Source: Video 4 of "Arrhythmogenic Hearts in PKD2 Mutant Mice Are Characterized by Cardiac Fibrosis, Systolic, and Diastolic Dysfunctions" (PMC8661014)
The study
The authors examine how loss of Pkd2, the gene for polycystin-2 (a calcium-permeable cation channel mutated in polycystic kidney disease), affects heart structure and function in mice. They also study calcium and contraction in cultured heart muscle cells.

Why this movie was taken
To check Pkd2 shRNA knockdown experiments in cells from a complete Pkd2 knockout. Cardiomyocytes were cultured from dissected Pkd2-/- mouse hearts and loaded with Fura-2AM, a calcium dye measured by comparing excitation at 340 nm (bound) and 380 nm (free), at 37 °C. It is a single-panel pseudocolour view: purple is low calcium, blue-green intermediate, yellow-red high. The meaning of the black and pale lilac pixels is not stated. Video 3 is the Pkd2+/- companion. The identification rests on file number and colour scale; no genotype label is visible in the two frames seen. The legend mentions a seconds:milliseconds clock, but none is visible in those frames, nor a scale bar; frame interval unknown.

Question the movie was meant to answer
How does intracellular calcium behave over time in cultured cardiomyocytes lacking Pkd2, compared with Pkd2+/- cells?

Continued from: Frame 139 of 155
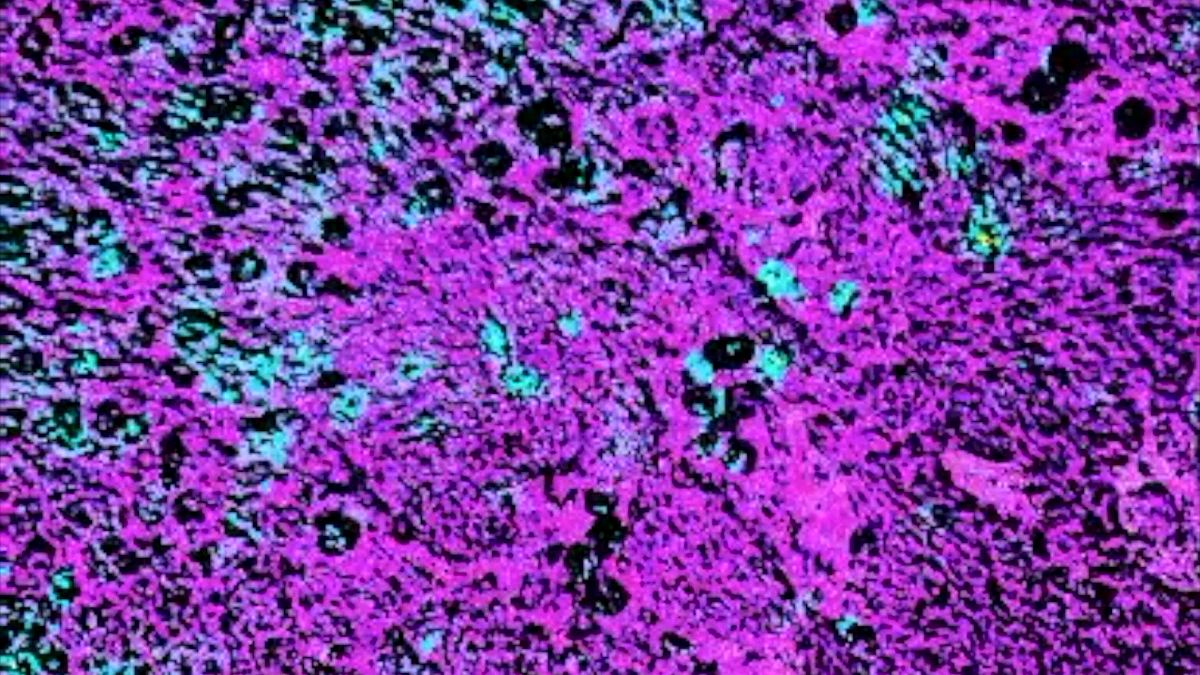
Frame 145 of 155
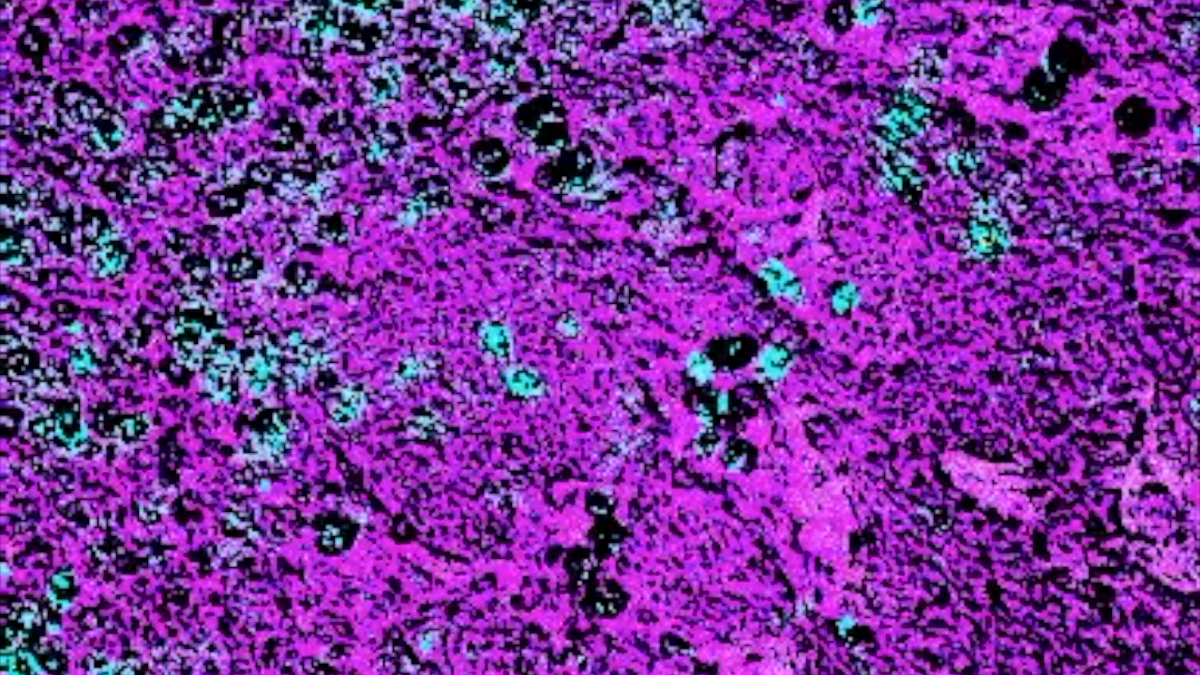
The culture is only partway down from its latest beat: cytosolic calcium falls across the layer, presumably through SERCA and the sodium-calcium exchanger, but stays higher than after the previous beat. The responsive patches keep many intermediate pixels, and the flanking cell that faded last time stays intermediate like its partner. The small cell beside the compact pair dims but remains visible. This image probably caught an earlier point in the decay; one incomplete fall is not evidence that cells presumed to lack polycystin-2 clear calcium slowly.

The oriented streaking has nevertheless gone from the active side and rounded bodies are back at their resting positions, so the tissue has already relaxed mechanically while calcium is still raised. The remaining signal in the patches is therefore unlikely to be motion and supports a real calcium rise. The compact pair rounds up again yet stays intermediate.

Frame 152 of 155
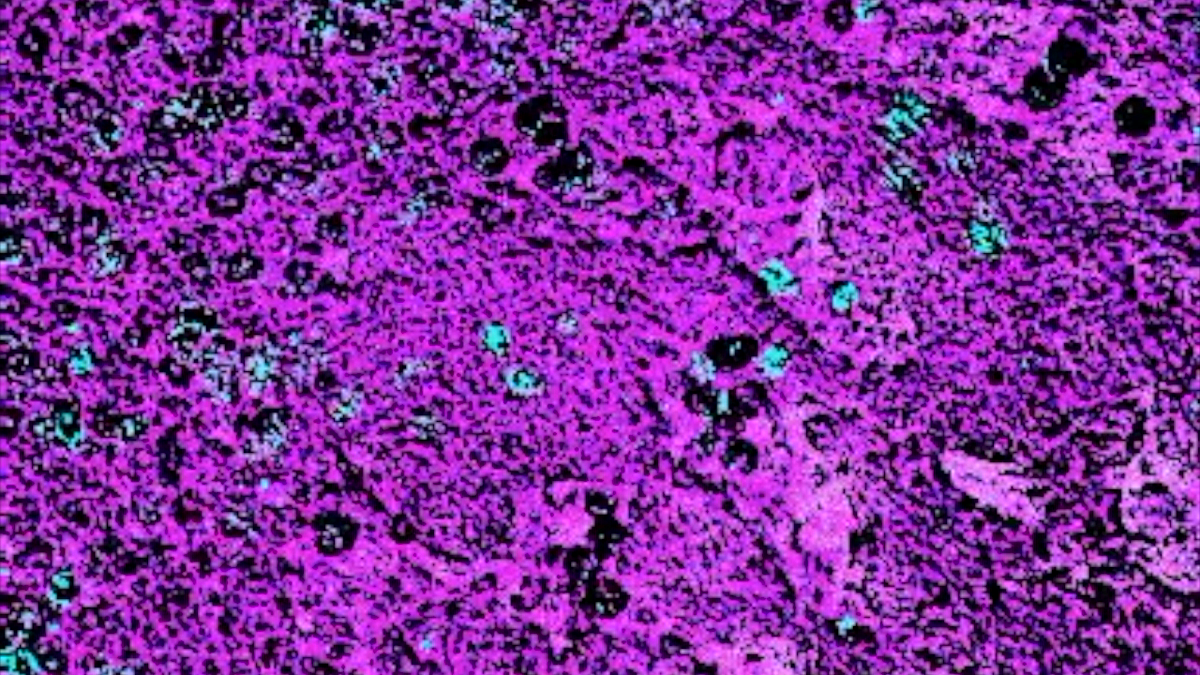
The culture keeps relaxing from the same beat: cytosolic calcium falls a second time with no visible rise in between, presumably as SERCA and the sodium-calcium exchanger continue clearing it. The responsive patches thin to scattered intermediate pixels, and the flanking cell that had stayed intermediate now nearly fades while its partner shrinks but persists. This supports my reading that the previous image caught the decay partway, though a missed beat could also separate the two.

Across the responsive layer, streaking had already gone before this drop and cells hold their positions, so motion explains little of it. That makes it some of the best evidence here for real calcium removal in cells presumed to lack polycystin-2, though its speed remains unreadable.

Both cells of the compact pair dim, the lower one more, and stay intermediate, so they too are clearing calcium but less completely than the patches. Pale areas spread slightly in smooth regions, so a general offset or less out-of-focus light may add to the fall.

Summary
In cardiomyocytes, an action potential triggers calcium release from the sarcoplasmic reticulum; SERCA and the sodium-calcium exchanger then clear it. This culture, presumably lacking polycystin-2, repeatedly shows that pattern as a shared rise and fall in Fura-2 ratio. Times are frame numbers because the interval is unknown. The movie holds 26 different images, each for about six frames.

Calcium appears low at frame 1. The same patches rise at frames 7, 19 and 31, each rise followed by a partial fall (13, 25, 37). Calcium then sinks in steps to near its starting level by 55, recovers slightly at 61, and rises again at 67, 79 and 91 with falls by 73, 85 and 97. A second stepwise sinking precedes rises at 115, 127 and 139. Calcium then falls in two steps, by 145 and 151.

All nine rises bring oriented streaking and a small shift of the rounded bodies on the active side, and every low image finds them back at, or close to, their resting positions. The culture is therefore contracting with its calcium rises. Motion between excitations may inflate some signals. Most dark rounded bodies stay unresponsive. Coupled spontaneous beating fits best, but held images hide beat rate, wave spread and clearance speed.

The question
The movie answers partly. If these are Pkd2-/- cells, loss of polycystin-2 does not abolish repeated calcium rises, contraction or recovery. Between closely spaced beats recovery is incomplete, but in the pause ending at 55 calcium returns close to rest. The state at 145, still raised after streaking and displacement had gone, and its further fall by 151 are the best evidence that real calcium change, not motion, is being read.

No Pkd2+/- cells appear here. In the companion Pkd2+/- movie, signal of intermediate level or above covers up to about a third of the field, against about 5% here, and rises come less regularly. That would fit weaker transients without polycystin-2, but it is one culture of each, with no clock and no known match in dye loading, cell density or colour scaling, so neither size nor rate can be compared safely. Apparent strength also varies within this movie (weaker at 79 and 127), which may reflect where sampling caught each beat.

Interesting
First, rises come in three runs of three, separated by pauses. Every rise falls on the same grid of two held images (12 frames), with gaps of 36 and 24 frames at the pauses. Sampling that slipped against a steady rhythm would be expected to shift the rises onto the alternate images after a lull; they do not shift. The tissue also stays at rest in the pause images. Skipped beats, from a pausing pacemaker or failed conduction, therefore seem likelier than a sampling illusion, though beats between images cannot be excluded. Fast imaging with simultaneous voltage recording in both genotypes would tell.

Second, the level between beats looks like unfinished relaxation. Compact cells stay intermediate between beats but read low at frame 1 and nearly so at 55, so their raised ratio is not fixed. Smooth areas sink too, so an offset may add to the deepest falls. I am fairly confident that calcium is incompletely cleared between beats, less so of its amount. Calibrating Fura-2 cell by cell and pacing at different rates, then stopping, would test it.

Third, neighbours differ in recovery: one cell flanking the dark body fades after most beats while its partner, which also beats, keeps part of its signal. The cause could be different clearance, dye loading or thickness. Caffeine release of stores, with contraction blocked, and troponin staining could separate these.

